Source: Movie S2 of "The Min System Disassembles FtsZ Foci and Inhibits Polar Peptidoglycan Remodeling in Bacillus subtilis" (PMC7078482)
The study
The authors grow B. subtilis in a microfluidic device that traps cells in narrow channels, so that they grow in single file under steady nutrient flow. They film the cells over many generations to measure growth, division and the behaviour of the cell division protein FtsZ, in wild type and in cells lacking MinD.

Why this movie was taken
It is the wild-type reference for FtsZ. Strain DK5133 makes mCherry throughout the cytoplasm (false-coloured red, showing cell bodies; a local drop in red is used to mark the boundary between cells after division) and mNeongreen-FtsZ from the native chromosomal site (false-coloured green). The strain also lacks epsH, to prevent biofilm in the device. The view is a red/green overlay of parallel horizontal channels, 1.0 to 1.6 µm wide, in LB at 37°C. There are 200 frames, one every 2 min, over 400 min. No clock or scale bar is printed.

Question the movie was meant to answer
Where is FtsZ in wild-type cells, and how does its distribution change over time as the cells grow and divide?

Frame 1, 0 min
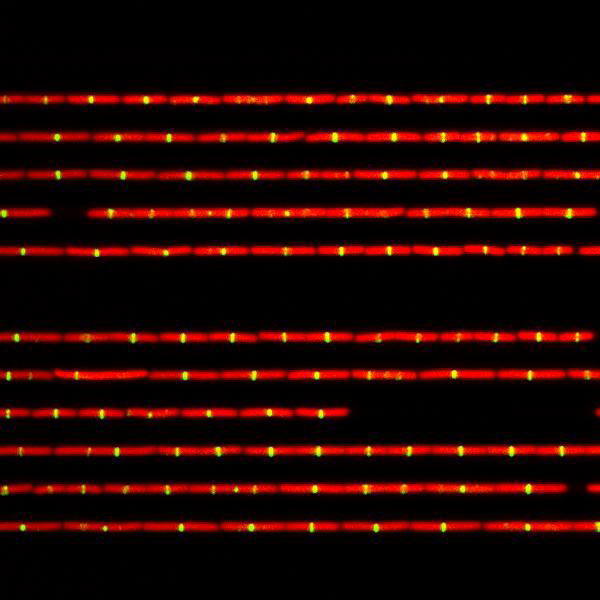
These *Bacillus subtilis* cells are growing in single file and dividing out of step, and most have already gathered FtsZ at the middle. FtsZ is a tubulin-like GTPase. Other work shows that its short filaments treadmill around the membrane, condense into a Z-ring and recruit the enzymes that build the septum. Nucleoid occlusion discourages assembly over the chromosome, while MinCD, concentrated near poles and new septa by DivIVA and MinJ, inhibits FtsZ there. In *B. subtilis*, Min is thought to act largely by clearing FtsZ from a finished division site so that it can be reused. This wild-type movie sets the baseline for cells lacking MinD: where FtsZ sits, and where it goes after each division.

In this frame, many cells carry one compact mNeongreen-FtsZ band across the cell near its midpoint, as expected of a mature ring. Others hold fainter, patchy or paired bands, probably rings still assembling or FtsZ moving between sites, though a still cannot tell these apart. Dips in cytoplasmic mCherry mark completed divisions, and most of these boundaries lack strong FtsZ, consistent with its removal from new poles. Some bands sit where mCherry is still continuous, so FtsZ is in place before the cytoplasm visibly separates. One unusually long cell has an off-centre band, so placement is not perfectly uniform.

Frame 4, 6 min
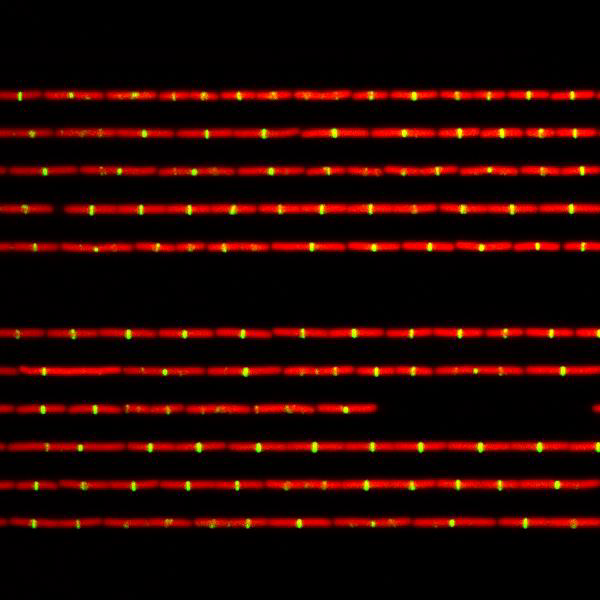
The cells are moving FtsZ from finishing division sites to their daughters' future midcells, within a few minutes. In one cell of the second channel, a bright central ring at 0 min gives way to scattered patches by 2 min, then to two bands at the quarter positions by 4 min. By 6 min an mCherry dip separates two daughters, each with a mid-cell band. So FtsZ leaves the old site and settles at the next ones before the cytoplasmic boundary is clear.

In the third channel, one cell briefly holds a compact central spot flanked by faint FtsZ patches; by 6 min only the flanking bands remain. The spot is probably the last of a constricted ring. This supports reading the patchy and paired bands as FtsZ in transit. The speed suggests reuse of existing subunits, probably helped by Min at the new poles, though new synthesis could contribute. The long cell keeps its off-centre ring without dividing.

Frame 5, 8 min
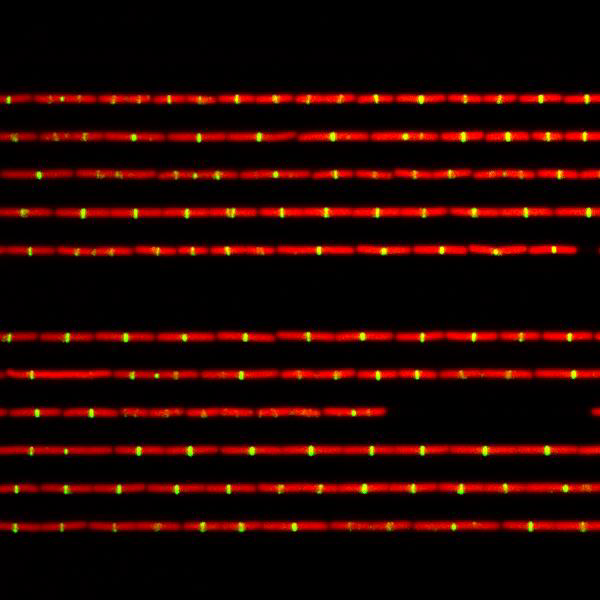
The dividing cells are dismantling old rings while assembling the daughters' new ones, so the two steps overlap. In the third channel, a cell with a bright central spot and only faint FtsZ on either side at 6 min now has a weak central remnant between two patchy bands. A neighbour in the same channel and a cell in the seventh show the same three-part pattern, with a small central dot between stronger flanking bands. The dot is probably FtsZ in a nearly closed septum. Cytoplasmic mCherry still shows no clear dip there, so the handover again precedes visible separation.

Daughter sites need not fill together: in the second channel, one cell keeps its central spot but gains a band on one side only. Subunits released from the old ring probably diffuse and reassemble, rather than the ring moving intact. Elsewhere, a faint band in the fourth channel sharpens, consistent with filament condensation, while the long cell remains undivided.

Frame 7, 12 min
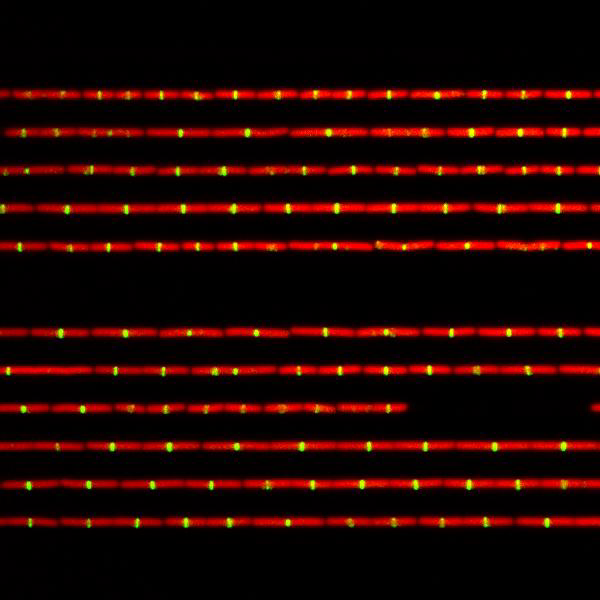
The cells are finishing the handover from old division sites to daughter midcells, and one shows it almost whole. In the third channel, a compact central FtsZ focus at 8 min became a dot between two flanking patches by 10 min, and by 12 min only the flanking patches remain. In the eighth channel, scattered FtsZ sharpens into bands, as expected if filaments gather at each daughter's middle.

The unequal filling noted earlier appears transient. The one-sided cell in the second channel has lost its central spot and now has a faint second band. A cell in the seventh channel now shows the same asymmetry, perhaps because one site nucleates sooner.

In the fifth channel, one central focus dispersed into patches, while its neighbour kept its focus but gained FtsZ beside one pole. So wild-type poles can hold FtsZ, at least briefly, despite Min; whether it forms a ring is unclear. The long cell remains undivided.

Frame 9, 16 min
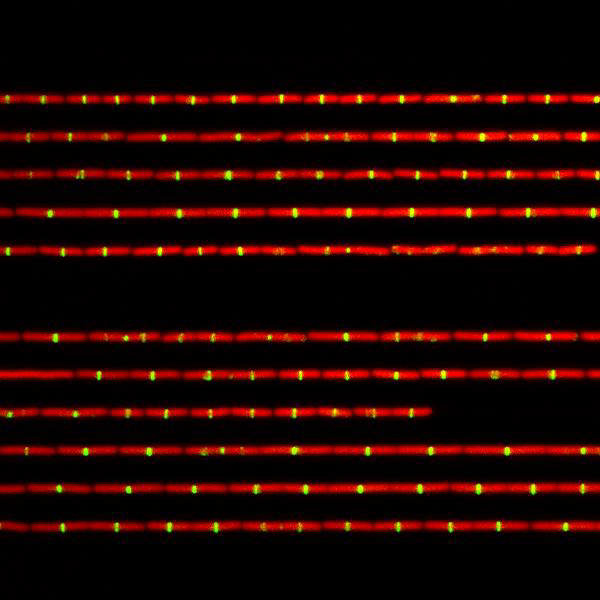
The cells are carrying the handover through to new rings, and one in the fifth channel shows it in order. Its dispersed FtsZ patches at 12 min gather into two bands by 14 min, and by 16 min an mCherry dip separates two daughters, each with FtsZ near midcell. The uneven cell in the seventh channel also evens out: its second band appears while the central dot fades, so the lag between sites lasts only minutes. Broad patches in the eighth channel narrow into bands, as expected if filaments condense.

The polar FtsZ in the fifth channel persists through 16 min, although that cell's central focus has broken up. Fainter patches now sit near a pole in a second-channel and a sixth-channel cell, both with compact central foci. FtsZ released late in constriction may assemble there briefly before Min clears it. No division is visible at these poles, so Min may restrain productive ring formation without excluding every filament.

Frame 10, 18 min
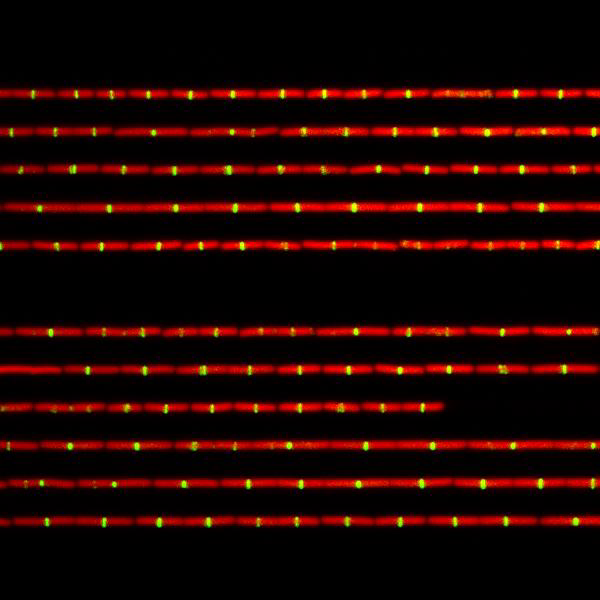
The dividing cells are emptying old rings fast, with the loss often complete within one 2-min interval. In the first channel, a bright central focus gives way to scattered FtsZ along much of the cell. In the second and ninth channels, central dots between flanking patches vanish, leaving only the flanking bands. This fits septal filaments depolymerising into subunits that reassemble elsewhere. New one-sided patches in the second and tenth channels again show one daughter site leading.

The fifth-channel cell with polar FtsZ now has an mCherry dip between two daughters. One keeps the polar patch, at the pole away from the new septum, but also has a faint midcell band; its sister has only a weak spot. So polar FtsZ can outlast a division without blocking midcell assembly, perhaps delaying an even split. In the sixth channel, another polar patch brightens as that cell's central focus shrinks, supporting the idea that late-constriction subunits assemble there. Neither polar patch has visibly produced a division.

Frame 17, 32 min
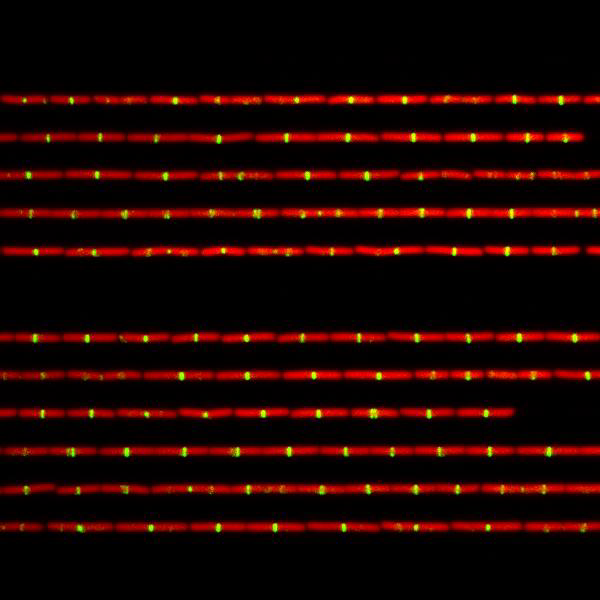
The cells of the fourth channel now hand over loosely together. At 18 min each long cell had a strong midcell ring; between about 20 and 32 min most lose it and assemble two daughter bands, some briefly keeping a central dot. The cells started out of step overall, but these neighbours probably share recent ancestry and so similar cycle timing. Third-channel cells did the opposite, many elongating around persistent rings, so the FtsZ pattern follows each cell's own stage.

A second-channel cell runs the whole sequence: its central focus disperses around 24 min, two patchy bands appear by 28 min, and by 32 min an mCherry dip separates daughters with sharp midcell rings.

In the fifth channel, the polar patch fades and is gone by 28 min while that daughter's midcell ring strengthens, without a polar division. Its sister's ring remains weaker. Polar FtsZ thus looks like a transient store, probably dispersed by Min and reused at midcell.

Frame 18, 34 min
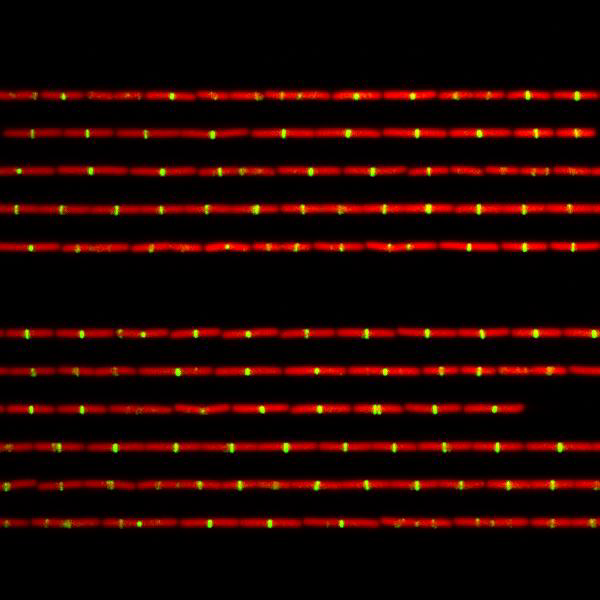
The dividing cells keep dismantling old rings and rebuilding at daughter sites, but sisters can part with very unequal FtsZ. In the third channel, an mCherry dip now separates a daughter whose patchy band has sharpened into a midcell ring from a sister holding only diffuse FtsZ. So daughter rings need not be ready before the cytoplasm visibly separates, and the site that nucleates first probably captures more subunits. Nearby, another newly separated daughter has two bands, one close to a pole.

The old ring's last stage is brief: central dots between flanking bands vanish in the fourth and seventh channels. A focus in the eighth channel breaks into faint patches, while one in the fifth dims as a band brightens on one side. In the sixth channel, a polar patch again brightens as its central focus shrinks, consistent with late-constriction subunits assembling there.

One eighth-channel cell resolves a broad midcell band into two close-set bands, probably an intermediate before condensation into one ring.

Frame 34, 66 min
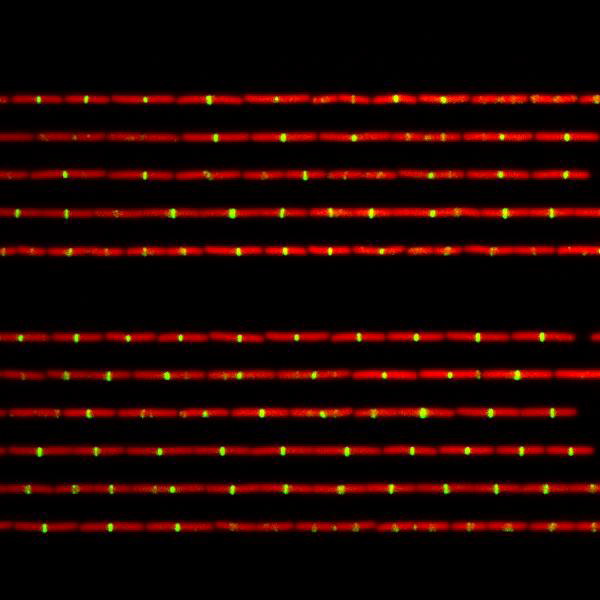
The cells move through another FtsZ cycle, holding rings far longer than they take to replace them. In the fourth channel, rings formed around 32 min move apart as cells elongate through 50 min. By 56–60 min several disperse into patches and daughter bands, so this near-synchronous group repeats its handover after roughly half an hour.

The double band is indeed a ring intermediate: the eighth-channel pair merges into one by 44 min, and a seventh-channel pair seen at 50 and 56 min becomes one bright ring by 66 min. Filaments, or small rings, probably coalesce laterally.

Beside that seventh-channel pair, the apparent sister holds only diffuse FtsZ at 50 min and a weak band at 54–56 min. Sister lag can therefore exceed ten minutes, longer than I suggested earlier, as if the leading site captures subunits first.

The sixth-channel polar patch seen at 34 min outlasts its cell's division, then fades by 50 min as a band beside it becomes that daughter's single midcell ring, so polar FtsZ probably feeds the productive site. A second patch there, beside a midcell ring around 58–62 min, is gone by 66 min without dividing, consistent with Min clearance.

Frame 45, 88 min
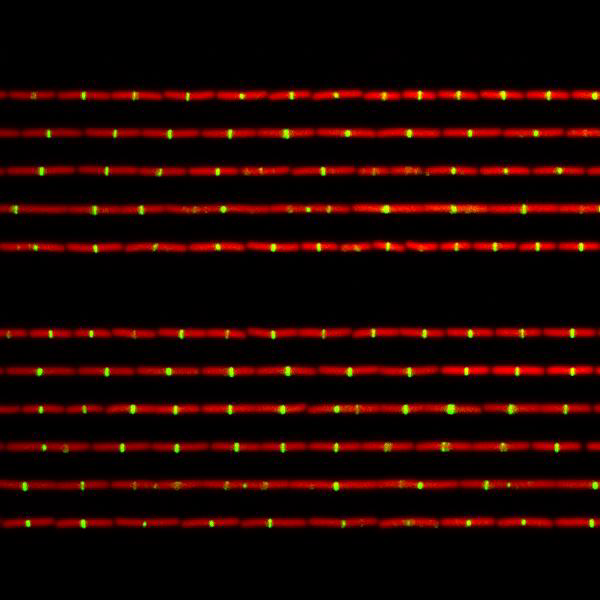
The cells of the sixth channel now run the handover nearly in step, much as the fourth-channel group did. At 66 min almost all hold one compact midcell ring; by 70–74 min many rings have shrunk to dots or given way to patches, and by 80 min mCherry dips separate daughters with bands of uneven strength. One daughter is still patchy at 84 min, but by 88 min most of the group carries a ring, with a few still weak. Slower sites thus catch up, probably by capturing remaining subunits and newly made FtsZ.

The seventh channel, mixed at 66 min, also settles into one midcell ring per cell, with most new poles dark.

In the fourth channel, rings persist until about 80 min, then some disperse; at 88 min a central dot sits between two flanking bands. That supports a cycle near half an hour. Eleventh-channel rings, assembled from patches after 66 min, include several that are now small foci, probably constricting septa.

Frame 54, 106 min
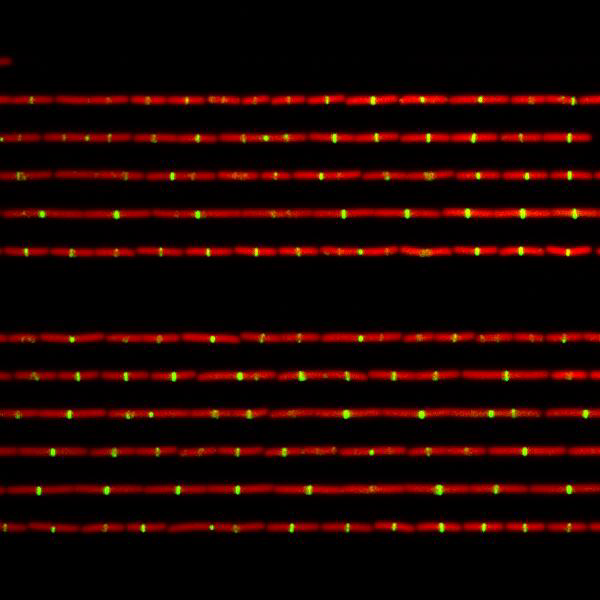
The cells of the sixth channel repeat their near-synchronous handover. Most of their compact rings shrink to foci and scatter between about 94 and 102 min, a few holding on longer, and by 106 min several separated daughters hold faint, patchy bands. About half an hour has passed since their last round, so the FtsZ cycle again matches division. Tenth-channel cells are at the opposite stage: their daughter sites, filled after 88 min, have mostly become stable rings.

Neighbouring fourth-channel cells show the handover clearly. In one, a central dot lies between two bands at 94 min and is gone by 96 min; both bands become strong rings, although no clear mCherry dip separates them at 106 min. FtsZ can thus leave at least ten minutes before visible separation. In the other, the lagging site goes from patch to ring in about ten minutes, so it catches up.

In the third channel, a long cell's ring dispersed around 100 min; FtsZ has now gathered into a band on one side while the other side holds only diffuse signal. One daughter site is therefore leading again, even though the band lies close to a pole of the undivided cell.

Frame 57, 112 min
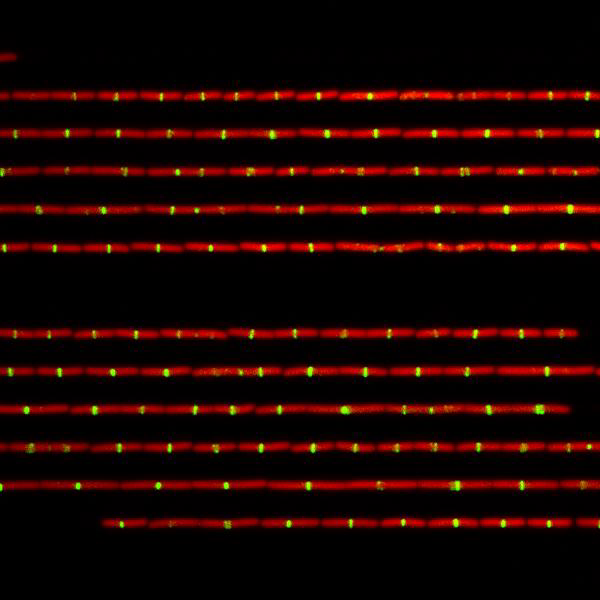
The cells complete another round of handover, and the eighth channel shows two neighbours doing it minutes apart. In the cell at the row's end, a central focus with FtsZ on one side gains a second flanking patch at 108 min. The focus is gone by 110 min, and by 112 min both daughter sites are bright, the outer one still a close-set double band. Its neighbour trails by about 4 min, its central focus dimming as patches flank it. The second site thus appears before the old focus is lost, supporting stepwise subunit recapture.

In the sixth channel, many faint, patchy daughter bands sharpen near midcell within 6 min. A fifth-channel cell, whose old focus had spread into a broad central patch by 106 min, resolves that patch into two weak bands with no dot left between them, so the last compact focus is not always seen at this frame rate.

The lagging third-channel site also catches up: by 112 min a shallow mCherry dip separates two daughters, each with a band near midcell.

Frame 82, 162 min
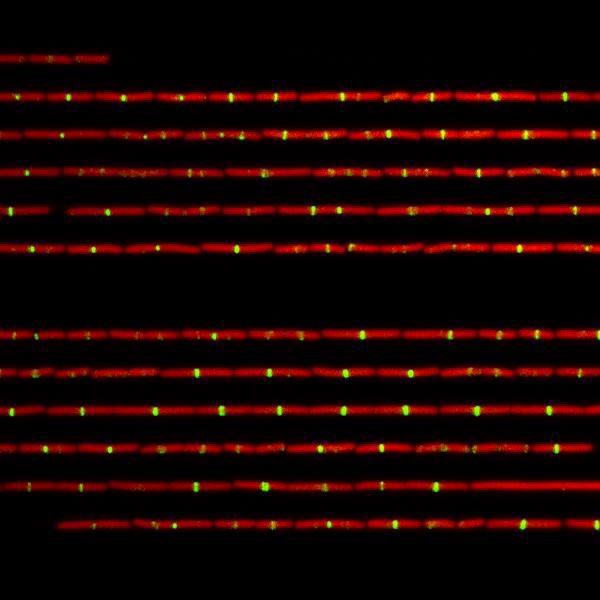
The cells keep their handover cycle running, but one steps out of it after an uneven start. In the tenth channel, a parent ring lost at about 104 min leaves one daughter with most of the FtsZ as a strong ring and its sister with a faint band. That sister never builds a full ring: it carries weak, shifting single or paired bands, then one faint off-centre band that disappears by 158 min. At 162 min its unbroken mCherry, brighter than its neighbours', runs to roughly twice their length. Growth thus continues without ring maturation. It may have received too little FtsZ or be under stress; loss of Min is not implied.

Elsewhere the sequence holds. In the second channel, two adjacent cells each have a central dot between daughter bands. In the ninth, two neighbours' compact bands at 154 min have scattered into patches by 162 min, so stage is still shared locally. Eighth-channel cells pass through uneven bands near 146 min and now nearly all hold one strong midcell ring.

In several channels cells also look longer than at 112 min, with fewer per channel, so division may be lagging slightly behind growth. Mixed cycle stages, changed nutrient supply or light stress could contribute.

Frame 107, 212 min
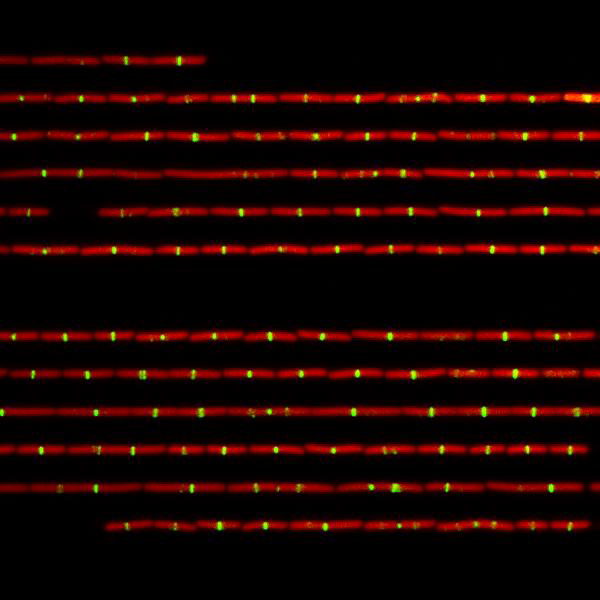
The cells keep cycling FtsZ and divide without a lasting delay. By 212 min, many in the sixth, seventh and ninth channels are shorter and carry one midcell ring. This weakens my 162 min suggestion that division was lagging; mixed cycle stages may explain those longer cells. The seventh channel shows widespread patches near 170 min, settles into rings, then has another mixed handover near 196 min, fitting a cycle of roughly half an hour.

In the eighth and tenth channels, cells at 212 min again hold a central dot between daughter bands. One fifth-channel cell carries a compact ring beside a pole from about 158 min, through its own birth, while its midcell holds only patches. The polar ring shrinks to a focus and is lost at 182–184 min, and only then does the midcell patch firm into a strong ring. The pole stays tapered and no minicell separates. Even with Min present, a polar site can thus hold a ring for about 25 min and probably compete with midcell, until it is cleared.

A first-channel cell brightens in both mCherry and FtsZ, yet gathers scattered FtsZ into a ring by 196 min. The joint rise suggests a general change, perhaps stress or slowed dilution, rather than FtsZ overproduction alone. The ring-less tenth-channel cell leaves view, so its fate is unknown.

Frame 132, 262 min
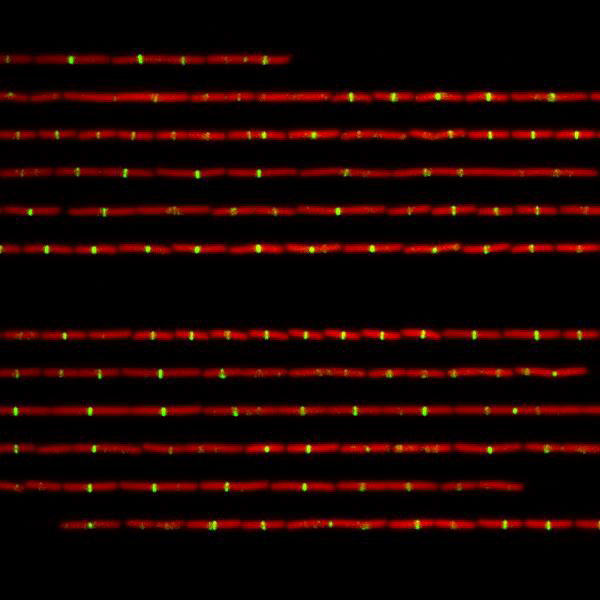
The cells keep handing FtsZ from old sites to new ones, with neighbours sharing a stage but channels out of phase. In the sixth channel, many rings give way to patches by 246 min; weak midcell bands follow at 254 min, and most of the short daughters hold compact rings by 262 min. The seventh channel runs later: patches seen around 220–228 min become strong rings by 246–254 min, then many disperse into uneven bands by 262 min. Its cycle is thus nearer 35–40 min, so half an hour is only approximate.

A very bright double band in the tenth channel persists from 220 to 236 min, so close-set bands do not always merge quickly. By 246 min a dot between two flanking bands lies about where it should have moved, so it probably still constricted and was emptied.

A third-channel cell becomes a short filament, reaching three to four times the typical cell length around one off-centre ring from 228 to 254 min. That ring is lost at 256 min, and at 262 min a long unbroken part still has several weak bands, perhaps because FtsZ is divided among competing sites. Elongation can therefore outrun ring assembly even in wild type.

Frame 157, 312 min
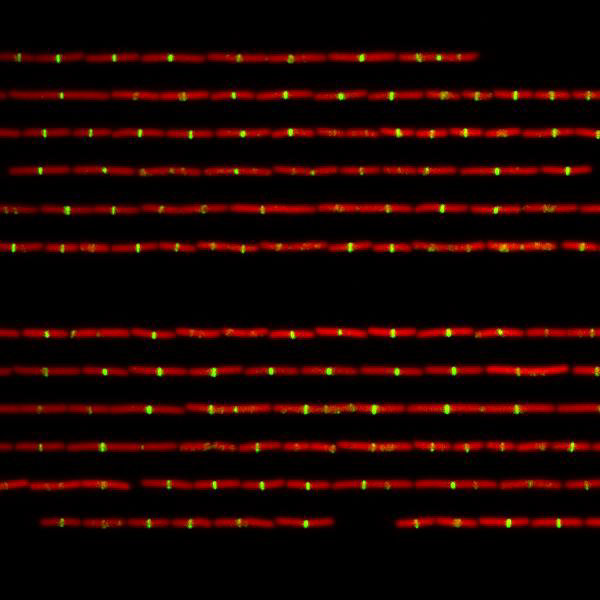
The cells keep their handover rhythm, but three drop out and lyse. From here I count every occupied channel, taking the edge row that has been filling as the first, so each earlier number rises by one. The eighth gathers the patches of 262 min into weak bands by 270 min and strong rings by 278 min. Another round of patches follows around 296 min and rings return by 304–312 min, supporting a cycle near 35 min. In the seventh, rings shrink to foci at 270 min, scatter by 278 min and re-form in several daughters by 288 min.

In the eleventh channel, a cell with a midcell ring brightens by about a third in mCherry at 274–278 min and its ring scatters. By 282 min its mCherry is gone while FtsZ patches still mark its outline; by 286 min the space is empty. In the twelfth, two sisters from a ring lost near 264 min hold broad, mostly weak FtsZ bands, brighten in mCherry and vanish within single 2-min steps, at 292 and 308 min, while neighbours stay put. Such abrupt loss of soluble protein fits lysis, not sliding; the cause could be wall failure, stress or prophage induction. The two sisters suggest a defect inherited or shared locally. An eighth-channel cell is now similarly bright, with only weak FtsZ.

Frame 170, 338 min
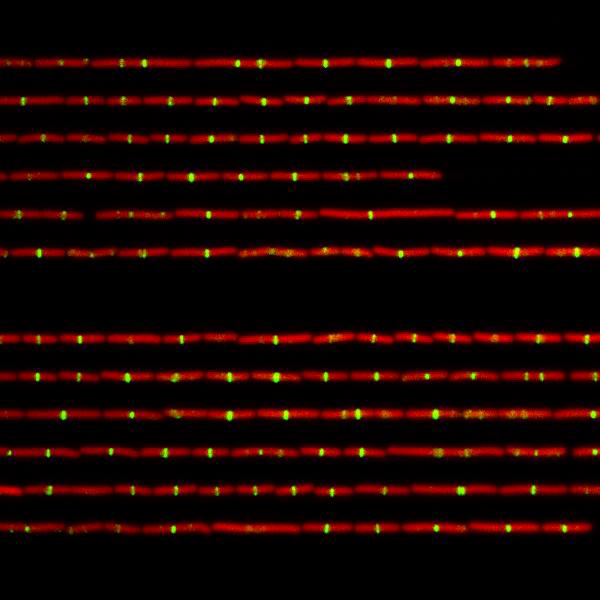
The cells complete another handover, and sister sites again catch up after an uneven start. In the sixth channel, one daughter gathers a broad FtsZ patch into a ring by about 320 min while its sister stays patchy until about 334 min; by 338 min both have strong midcell rings. Seventh-channel cells, whose rings last scattered near 278 min, mostly scatter them again between about 310 and 324 min and carry midcell bands in short daughters by 338 min, a cycle of roughly 35–40 min.

A close-set double band in a long eleventh-channel cell remains bright at 338 min, so coalescence is not always quick. A fifth-channel cell reaches about twice its neighbours' length with one off-centre ring and unbroken mCherry, so elongation can outrun septation. In the twelfth channel, another cell loses its weak ring around 316 min and elongates with only diffuse FtsZ as its mCherry rises, much like the sisters that lysed there.

The bright eighth-channel cell leaves view by 324 min without visible lysis. Cells sliding apart can also open gaps, as in the fourth channel at 334 min, which closes by 338 min with its cells intact; such a gap differs from the earlier ones, where a whole bright cell disappeared in place.

